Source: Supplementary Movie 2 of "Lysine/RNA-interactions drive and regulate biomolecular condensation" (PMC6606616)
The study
The authors combine bioinformatics, NMR, microscopy and a cell-based stress granule assay to study the part lysine plays in the condensation of proteins with RNA. They use short synthetic peptides and pieces of the Alzheimer's-linked protein tau, in purified form.

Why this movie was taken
It is part of the basic description of droplets made from K18, the repeat domain of tau (20 lysines, 1 arginine), mixed with polyU RNA. There are no cells. The standard mix in the paper is 50 µM K18 with 125 µg/ml polyU RNA in 25 mM HEPES, pH 7.4, with 1 mM DTT, at room temperature; the movie's own conditions are not listed. It is a single grey panel that looks like differential interference contrast (DIC), taken on a Leica DM6000B with a 63x water immersion objective. In DIC the shading shows optical relief, not a fluorescent marker. No scale bar, clock or frame interval is given.

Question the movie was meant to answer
How do the K18/RNA droplets behave over time, in shape, size, number and position, including when they are near each other?

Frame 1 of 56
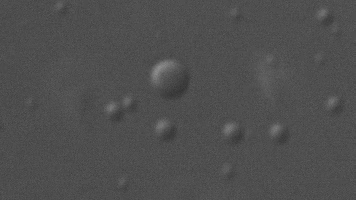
K18, the repeat domain of tau, and polyU RNA have already separated from the buffer into dense droplets. K18 is a disordered chain with many positively charged lysines, and polyU is a flexible polyanion with little base pairing. Attraction between opposite charges is the main driver of such mixing into a condensed phase (complex coacervation); in a related tau/RNA system, entropy gain also contributes, probably through released hydration water (PMC6450672). Each droplet is therefore probably a crowded, hydrated network of weak, exchanging lysine-phosphate contacts, in equilibrium with a dilute solution of both partners. The DTT in the standard mix would keep K18's two cysteines reduced, so disulfides should not lock the network.

One large droplet, about twice as wide as the next largest, sits among roughly a dozen smaller ones. The droplets in focus have smooth, round outlines, as expected if surface tension shapes a fluid, although a single frame cannot exclude a gel that set while round. Two small droplets lie almost side by side near the large one without visibly sharing a body. The faintest ones probably lie out of the focal plane, and the diffuse patches cannot be identified.

The test is what happens on contact: liquid droplets should merge and round up, whereas hardened ones should stick together without merging. Growth of large droplets while small ones shrink without contact would instead suggest Ostwald ripening.

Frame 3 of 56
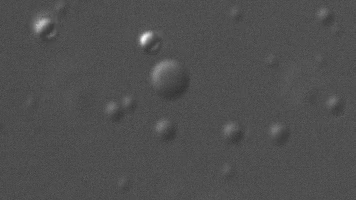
Two more K18/polyU droplets have entered the observed layer, probably carried in by sedimentation or flow rather than condensing here. Neither is recognisable one frame earlier, yet both are already about half as wide as the large droplet. Growth from nuclei would be expected to pass through smaller sizes, though the unknown frame interval leaves this unproven. The diffuse patches change place from frame to frame, so they now look like droplets drifting well out of focus, a possible source of arrivals.

The resident droplets keep their positions and sizes, including the close pair, which suggests that they rest on or adhere to the glass. The newcomers show much stronger relief, perhaps because they are still nearly spherical while the residents have wetted the surface and flattened into shallow caps; a different focal height could also contribute. One newcomer lies just beside the large droplet with its own outline intact, so there is no fusion yet, and they may not be at the same height.

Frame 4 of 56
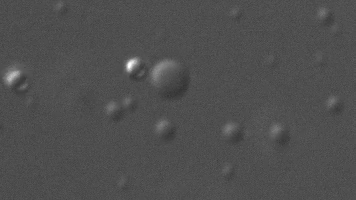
The two newly arrived K18/polyU droplets are being carried along by flow, while the residents stay anchored. Both newcomers move in almost the same direction, which independent Brownian motion would rarely produce. This strengthens flow over settling alone as the way they arrived. The one farther from the large droplet travels about twice as far. In shear flow, liquid moves faster away from a stationary surface, so this droplet probably rides higher above the glass, and its slightly softer outline fits a different height. Drag from the glass or the large droplet could also slow its partner.

The residents, even the smallest, do not follow the stream, which supports adhesion to the glass.

The slower newcomer is now passing alongside the large droplet, slightly closer than before. Both keep their round outlines, and no neck joins them. This is a near approach, possibly at different heights, so it does not yet test whether they can fuse.

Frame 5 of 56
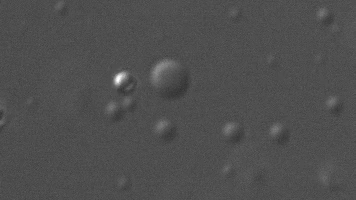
The mobile K18/polyU droplet has passed the large one without fusing and is being carried away, so this was a fly-by. The gap between them widens, both keep their size and round outline, and no bridge or tether is left behind. A difference in height or an undrained film of buffer would be enough to keep their surfaces apart, so the miss does not argue against liquidity.

The same stream still carries both newcomers, but it is slowing. The farther one, now leaving the field, and a defocused droplet elsewhere each take a step about a third shorter than before; the near one's step falls by almost half. The farther newcomer therefore now moves more than twice as far as its partner. The difference persists as the partner separates from the large droplet, which favours a height difference in shear flow over drag from that neighbour, and the partner may already be sinking toward the glass.

The anchored droplets show no clear change in size or place. The remaining mobile droplet has now come almost against the smaller member of the close pair, still with a separate outline, so a second chance for contact is beginning.

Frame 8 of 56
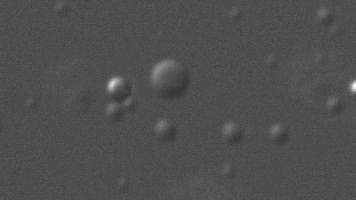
The mobile K18/polyU droplet has probably landed and is beginning to wet the glass. It takes one more short step downstream, then stops beside the close pair. The stream has also weakened: a defocused droplet that was making steps of more than one droplet width now drifts several times more slowly. It has not ceased, however, since other diffuse patches still move and another high-relief droplet arrives from the side. Slower flow thus brings the droplet nearly to rest, and adhesion, perhaps helped by contact with the pair, would explain why it stays fixed while others drift.

As it stops, its strong relief softens to about half, the bright feature inside its far rim fades and its outline widens slightly. This is what a near-sphere would show as it flattens into a cap, so it supports the earlier idea that residents are wetted droplets. Condensates with very low surface tension commonly spread on untreated microscope glass (PMC10586374). Spreading would need a network that can rearrange, but a focus shift from settling could produce part of the change.

Its edge now overlaps the smaller member of the pair, yet all three remain distinguishable, without clear fusion. The overlap could be projection, or a buffer film may still separate them. The other residents hold steady.

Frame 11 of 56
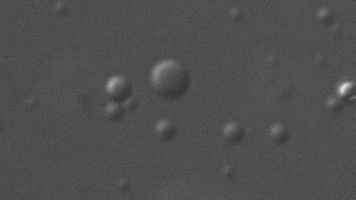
The landed K18/polyU droplet is now held in place and continues to relax onto the glass. It stays beside the close pair while its relief softens further and its outline widens slightly. The residents keep their contrast, so a whole-field focus change is unlikely; spreading into a cap is the better reading, though settling of this droplet alone could contribute.

The smaller member of the pair is meanwhile losing its own relief step by step, to roughly half of what it showed when the droplet stopped beside it. The landed droplet no longer travels, so it is not simply sliding over its neighbour; its spreading edge is either covering the small droplet or beginning to absorb it. The larger member keeps its relief and outline, so no fusion with that one has begun.

Upstream, the new droplet comes fully enough into view to show the strong relief and bright inner far-rim feature of the earlier newcomers, as expected for a still nearly spherical body. After one larger step it creeps toward a small anchored droplet and reaches its edge without visibly merging. A diffuse patch also makes a shorter middle step, suggesting that the flow is uneven, but then moves farther than the droplet. Drag near the glass is therefore probably slowing the newcomer too.

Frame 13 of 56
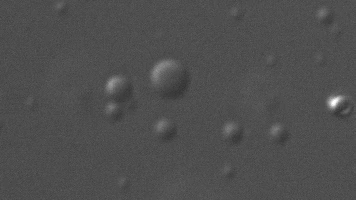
The landed K18/polyU droplet is probably taking in the smaller member of the close pair, the first likely coalescence of this movie. The small droplet's bright side fades almost completely within two frames, leaving a shaded trace at the landed droplet's edge, while other anchored droplets keep their relief. The landed droplet is stationary and only widening, so this is either absorption across a growing neck or covering by its spreading edge. Absorption would need chains that exchange their lysine-phosphate contacts and flow. The larger member of the pair stays distinct.

Upstream, the arriving droplet moves over the position of a small anchored droplet. The pair first shows an elongated profile, then a single strong outline in which the small droplet cannot be seen. That looks like fusion, but a high-relief droplet riding above a faint neighbour would hide it in the same way, and no neck is seen. The newcomer's strong relief and bright inner rim persist, so it has not flattened like the earlier arrival. A diffuse patch still drifts downstream, so flow continues.

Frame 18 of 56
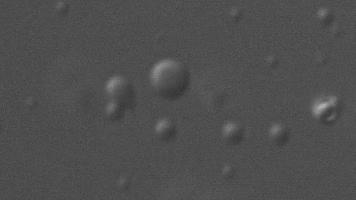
The landed K18/polyU droplet is coalescing with the small neighbour at its edge. Its shaded flank extends step by step into the place that neighbour occupied, and they now share one lopsided outline with a corner where the small droplet sat; the small droplet's own bright side does not return. The flank also runs down beside the larger member of the close pair, closing the gap, although that droplet's own relief remains visible and only begins to weaken in the latest frame. Surface tension should pull a fused body round; adhesion to the glass could pin its edge and keep the corner. Overlap at different heights is now the weaker explanation.

Upstream, the newcomer creeps downstream with its curved inner rim intact, then makes a larger step, and a second lobe appears on its upstream side, exactly where the small anchored droplet sat. The small droplet has therefore probably been covered and is now being uncovered, rather than absorbed. The newcomer's strong relief fades late and its outline broadens, while other residents hold theirs. Unlike the landed droplet, it keeps its inner crescent and keeps moving, so a change of height fits better than wetting.

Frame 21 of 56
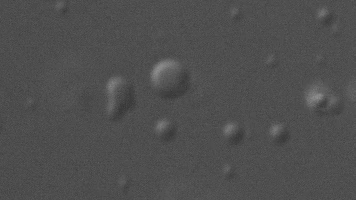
The landed K18/polyU droplet is now fusing with the larger member of the close pair, the most convincing coalescence so far. The notch between them fills progressively until a single bright edge and a single shaded flank run along one elongated body, which simple overlap would not readily produce. Surface tension is probably driving this by widening the neck, which needs chains that can flow and exchange lysine-phosphate contacts. The body has not yet rounded up; viscosity, or an edge pinned on the glass, could slow it.

Upstream, the newcomer moves off downstream, slowly and then in a larger final step, and the small droplet reappears separately at its former place. The newcomer had ridden over it, separated by buffer or height, so contact in projection was not fusion. Its outline broadens and blurs as it leaves, probably because it lifts away from the focal layer near the glass. A new diffuse patch at the upstream edge suggests that flow continues.

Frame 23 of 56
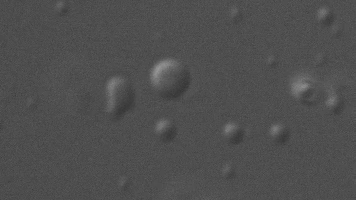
The upstream K18/polyU droplet has now cleared its small neighbour, which confirms that they passed without coalescing. The mobile droplet continues downstream in two similar steps, opening a widening gap with no visible tether. The small droplet stays at its former place with its own compact relief, so it was not visibly absorbed or dragged along, and its adhesion to the glass evidently resisted the passing body. The mobile droplet remains broad and blurred, with faint rings at its far side, which fits the earlier idea that it rides above the anchored layer. Behind it a still more diffuse patch, probably a droplet farther from focus, drifts the same way, so the flow persists.

The fused body beside the large droplet changes little. Its lower end looks slightly shorter and its outline fuller, consistent with slow rounding by surface tension, but the shift is small. It stays elongated, so viscosity or pinning on the glass probably still slows its relaxation. Other residents hold steady.

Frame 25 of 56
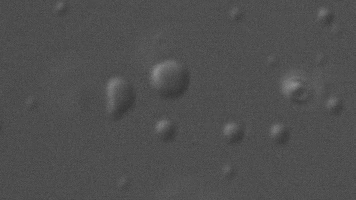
The fused K18/polyU body continues to relax slowly toward a more compact shape. Its downstream side is now almost straight, while the opposite flank bulges slightly further, so the last trace of the indentation between the two original droplets is fading. Surface tension acting on a viscous network would do this, and the straight side may be where the contact line is still pinned on the glass. The change is small, but it continues the same trend and supports true coalescence over overlap.

A defocused droplet that earlier drifted up to one side of the large droplet now emerges beyond the opposite side, so it has crossed it at another height without fusing. The large droplet's rim looks slightly dented in the latest frame just where this body lies. The overlying droplet is probably altering the optical path, so I would not read this as fusion or deformation.

The mobile droplet advances in two similar, modest steps and keeps its blurred, ringed outline, so it still appears to ride above the anchored layer. The small droplet it passed remains in place, and the other residents are unchanged.

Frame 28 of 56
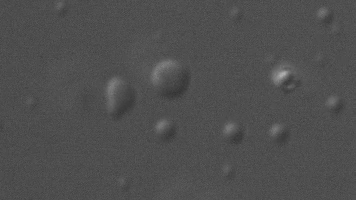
The mobile K18/polyU droplet is probably sinking back toward the anchored layer as the stream carries it on. Its blurred body tightens within one frame into a smaller, brighter shape with strong relief, and stays that way. The residents keep their contrast, so the droplet's own height has probably changed, rather than its volume. Faint rings persist on its far side, so it may not yet be at the residents' level. It keeps moving downstream, with a larger middle step, so it has not adhered. A weak patch behind it gains ground and nearly reaches its trailing edge, perhaps a droplet in faster liquid higher up; there is no sign of contact.

The large droplet's rim stays distorted, but the flattened or dimmed stretch shifts around the rim as the defocused droplet drifts past it. A distortion that travels with the passing body is optical, not a change in the large droplet itself. The fused body remains elongated and shortens by only a few percent, so its rounding is slow but has not stopped.

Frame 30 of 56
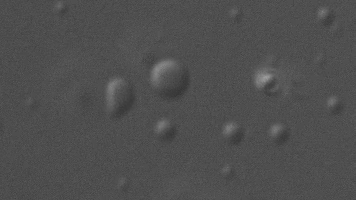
The mobile K18/polyU droplet is still being carried, and its height has probably changed again. Its strong relief softens and its lit side broadens, as when it rode away from the small droplet upstream, so it is more likely moving away from the focal layer than settling onto the glass. A landing droplet would be expected to stop and hold its place; this one makes two clear steps, the second shorter than the first. Its steps have been uneven throughout, so the shorter one is not by itself evidence of drag.

A faint small droplet beside its path keeps its place as the mobile one passes, so it is probably anchored to the glass. The two come close without visibly merging. A weak halo still trails the mobile droplet, and may be a second droplet at another height or residual defocus.

The fused body remains elongated, with any further rounding too small to be sure of. The diffuse dark spot now seen beside the large droplet is the shaded side of the same defocused droplet that crossed it, now clear of the rim; the rim there looks nearly round again, as expected if the dent was optical.

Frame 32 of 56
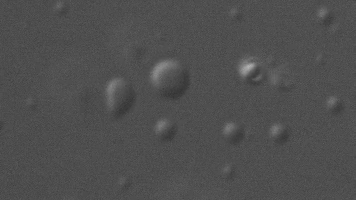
The mobile K18/polyU droplet is still carried by the flow and has not landed. It advances in two steps, the second somewhat shorter, while its relief sharpens again and the bright inner crescent at its far rim returns. The residents keep their contrast, so this droplet has probably changed height relative to focus once more. Its height evidently fluctuates as it travels, and it still looks near-spherical rather than wetted.

The trailing halo now separates into a patch with its own lit and shaded sides, so it is probably a second, out-of-focus droplet rather than residual defocus. It falls behind in the latest step with no visible bridge, so it is not in steadily faster liquid; uneven flow at its height fits better.

The dark spot beside the large droplet also drifts downstream with its paler lit side, as expected for the defocused droplet that crossed there. The fused body remains elongated, and the anchored droplets hold their places.

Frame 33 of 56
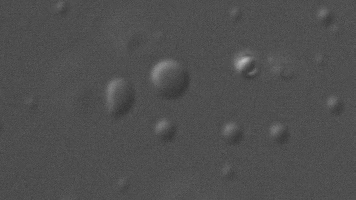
The K18/polyU droplets still off the glass are being carried by a flow that probably differs with height. The mobile droplet takes one modest step, about a third of its width. The defocused droplet behind it and the defocused one beside the large droplet move the same general way but farther. The one beside the large droplet keeps roughly the mobile droplet's heading, while the trailing one takes a steeper line. Longer steps at other heights are what shear flow above a stationary surface would give. Over one frame, though, the diffuse edges make the exact paths uncertain.

The trailing droplet also fades and the gap behind the mobile one opens, so their closeness brought no visible contact.

The mobile droplet keeps its strong relief and bright far-rim crescent, with no sign of wetting or arrest. The fused body and anchored droplets do not measurably change over this single frame, as expected if rounding is slow.

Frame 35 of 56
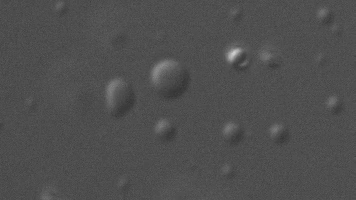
The trailing K18/polyU droplet is probably moving toward the height of the mobile one, and the two now travel together. Its broad, patchy image tightens over both frames into a compact body with one lit and one shaded side, while the residents keep their contrast, so a change in its own height explains this better than growth.

The mobile droplet barely moves, then takes a clearly larger step; the trailing one also moves farther in that second step, along much the same line. Their gap stays nearly constant, without a bridge, so sharing a stream does not by itself bring them into contact. The defocused droplet beside the large one moves farther and on a different heading, which supports layered flow.

Another defocused droplet enters at the field edge, probably carried in. The mobile droplet's strong relief and the fused body's elongation persist, with no visible landing or further rounding.

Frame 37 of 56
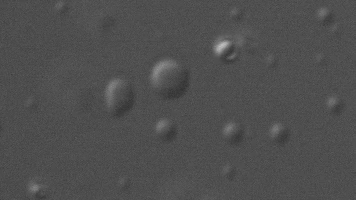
The trailing K18/polyU droplet is overtaking the mobile one and probably leaving its height, so both are again carried by liquid moving at different speeds. It covers about twice the distance and closes most of the gap. It is still compact in the first of these frames, then its outline spreads and fades until it is a faint patch at the mobile droplet's flank. The mobile droplet keeps its strong relief and bright far-rim crescent, without a neck or visible growth. This is therefore more likely another crossing at different heights than fusion.

As the trailing droplet clears, a faint small droplet is uncovered where it had been and stays in place, so it is probably anchored. The two bodies that passed over it left it unchanged.

The newcomer at the field edge drifts in and sharpens, so it is probably nearing the focal layer. The fused body stays elongated, and the other anchored droplets hold steady.

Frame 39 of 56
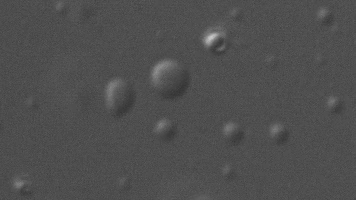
The trailing K18/polyU droplet has caught up with the mobile one, and is probably passing it at another height rather than fusing. Its weak patch closes on the mobile droplet's flank, and by the latest frame only a thin halo lies along one side of the mobile droplet's rim. The mobile droplet keeps its size, strong relief and bright far-rim crescent, with no neck or sudden rounding to suggest that material joined it. The halo could also be the mobile droplet's own defocus, so the coming frames must show whether the trailing droplet reappears.

The mobile droplet takes two steps of similar size, the second on a somewhat turned heading. The newcomer near the field edge and the dark spot both travel farther, on headings close to each other, which again fits layers of liquid moving differently. The newcomer stays compact but does not adhere.

The faint droplet recently uncovered remains in place, supporting anchorage. The fused body stays elongated, without measurable rounding.

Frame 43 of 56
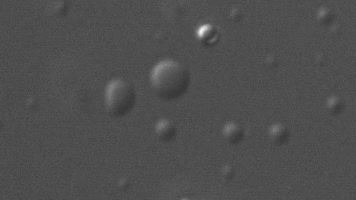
The trailing K18/polyU droplet has passed the mobile one without fusing, which confirms a crossing at different heights. Its halo leaves the mobile droplet's rim, and a faint lit-and-shaded patch appears beyond it on the downstream side, then pulls away with no bridge. The mobile droplet shows no growth, so the halo was not material being absorbed.

The mobile droplet has meanwhile slowed markedly. After one modest step it only creeps, with a small wobble sideways to its earlier path, and covers about half its width overall. The passing droplet travels several times farther, and the newcomer moves quickly to the field edge and leaves, so the flow has not stopped. The mobile droplet has therefore probably sunk into slow liquid near the glass, where drag or brief adhesion holds it back and thermal jostling shows more. Its relief sharpens and its bright far-rim crescent persists, so it has not visibly wetted the surface.

The anchored droplets stay put. The fused body draws in by a few percent along its length while its width holds, so it is still rounding slowly.

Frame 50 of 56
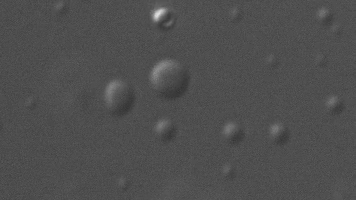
The mobile K18/polyU droplet has not been captured by the glass. It resumes its journey in an uneven, stop-and-go way, with near-pauses separated by steps of about half its width, covering roughly two widths in all. Brief sticking near the surface, changes in its height or an unsteady stream could each cause this, and no sharp neighbouring tracer is left to separate them. My earlier reading that it had sunk into slow liquid therefore describes at most a temporary hold.

It passes the large droplet across a clear gap, so fusion is not tested again. Its strong relief and bright far-rim crescent persist, as expected for a near-sphere that has not wetted the glass.

The fused body may be marginally shorter and rounder, but it remains elongated, so viscosity or edge pinning still holds it back. The anchored droplets keep their places and sizes, the smallest included, so Ostwald ripening is not measurable on this timescale.

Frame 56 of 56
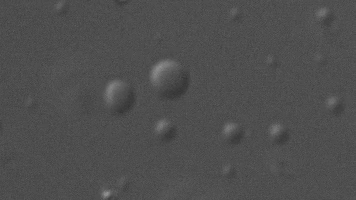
The fused K18/polyU body is still relaxing at the end, but it is not yet round: it remains about a quarter longer than wide. Its lower end draws in a little while its width holds or grows slightly. The shift is small, but it continues a steady trend, since the body was about three quarters longer than wide soon after it formed. Surface tension is probably still working against viscosity or a slowly creeping edge on the glass. A fully set gel or a permanently pinned edge would not keep changing in this way.

The mobile droplet leaves the field in uneven steps with its strong relief intact, having neither wetted the glass nor fused. Another high-relief droplet enters from the field edge and moves in the same general direction, coming close to a faint anchored droplet without visible merging, and diffuse patches also drift, so flow persists.

The residents stay put without measurable growth or shrinkage. Over the movie, passes by drifting droplets did not produce fusion, whereas the one droplet that landed merged with both neighbours, and the fused body relaxed as a viscous liquid would.

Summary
K18's positively charged lysines and polyU's phosphates probably hold these condensed droplets together through weak, exchanging contacts. No clock is given, so times are frames. Droplets already exist at frame 1; most stay fixed, probably adhered to the glass, while an uneven flow carries others past. Two enter by frame 3. One passes the large droplet without merging (frames 4–5), then, as the stream itself slows, stops beside a close pair and softens in relief, probably wetting the glass (frames 6–11). The smaller neighbour fades into it (frames 8–13) and leaves a shared, lopsided outline (frames 14–18); the larger merges by frame 21. The fused body then rounds slowly and continuously: it is about three quarters longer than wide at frame 22, half longer near 32, and still about a quarter longer at the end. An apparent upstream fusion at frame 13 was a pass: the small droplet reappears unchanged (frames 18–23). A defocused droplet crosses the large one (about frames 19–25), and a trailing droplet crosses the mobile one (frames 37–43), both without merging. The remaining anchored droplets show no measurable growth or shrinkage.

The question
The movie answers partly. Anchored droplets keep their position, size and round shape, while free ones drift unevenly, changing speed, heading and probably height. Number in view changes mainly by arrival, departure and local merging; no nucleation is demonstrated. Drifting neighbours pass without fusing (frames 4–5, 13–23, 19–25, 37–43), probably often at different heights. Prolonged proximity after landing leads to fusion with both neighbours: convincingly with the larger (separate outlines at frame 11, one elongated body at 21–25), and very probably with the smaller, which never reappears. The steady rounding supports liquid-like, viscous behaviour. The movie cannot give viscosity, true contact rates or three-dimensional shapes, because scale, frame interval and heights are unknown.

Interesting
1. Fusion follows a delay after the droplet arrives: only a few frames for the smaller neighbour (fading from about frame 8, nearly gone by 12), but more than ten for the larger (merging at 18–21). The larger may have merged only once the spreading edge reached it; a draining buffer film, surface charge or separation in height could also delay merging. The delay is fairly certain, its cause unknown. Bring droplets together with optical tweezers, vary salt and the K18:RNA ratio, and measure zeta potential.

2. The fused body is still elongated at frame 56, over 30 frames after joining. High viscosity, elasticity or contact-line pinning could slow it. Slow rounding is well supported; the mechanism is not. In the same study's tau/dextran movie, a drifting doublet becomes one round body within a single frame, and other tau/RNA droplets merge almost instantly (PMC5500003). That makes a drag from the glass plausible here, though composition and frame interval may differ. Compare timed fusions in suspension and on glass, add FRAP or microrheology, and test droplet age and reducing conditions.

3. One droplet changes from a mobile, high-relief body to an anchored, softer one after landing (frames 6–11), suggesting that glass captures and flattens it. Low-tension condensates commonly wet microscope slides (PMC10586374). Anchoring is fairly certain; flattening is moderate, because DIC relief depends on focus. Image labelled K18 by confocal sections, measure contact angles, and compare bare with PEG- or lipid-coated glass.

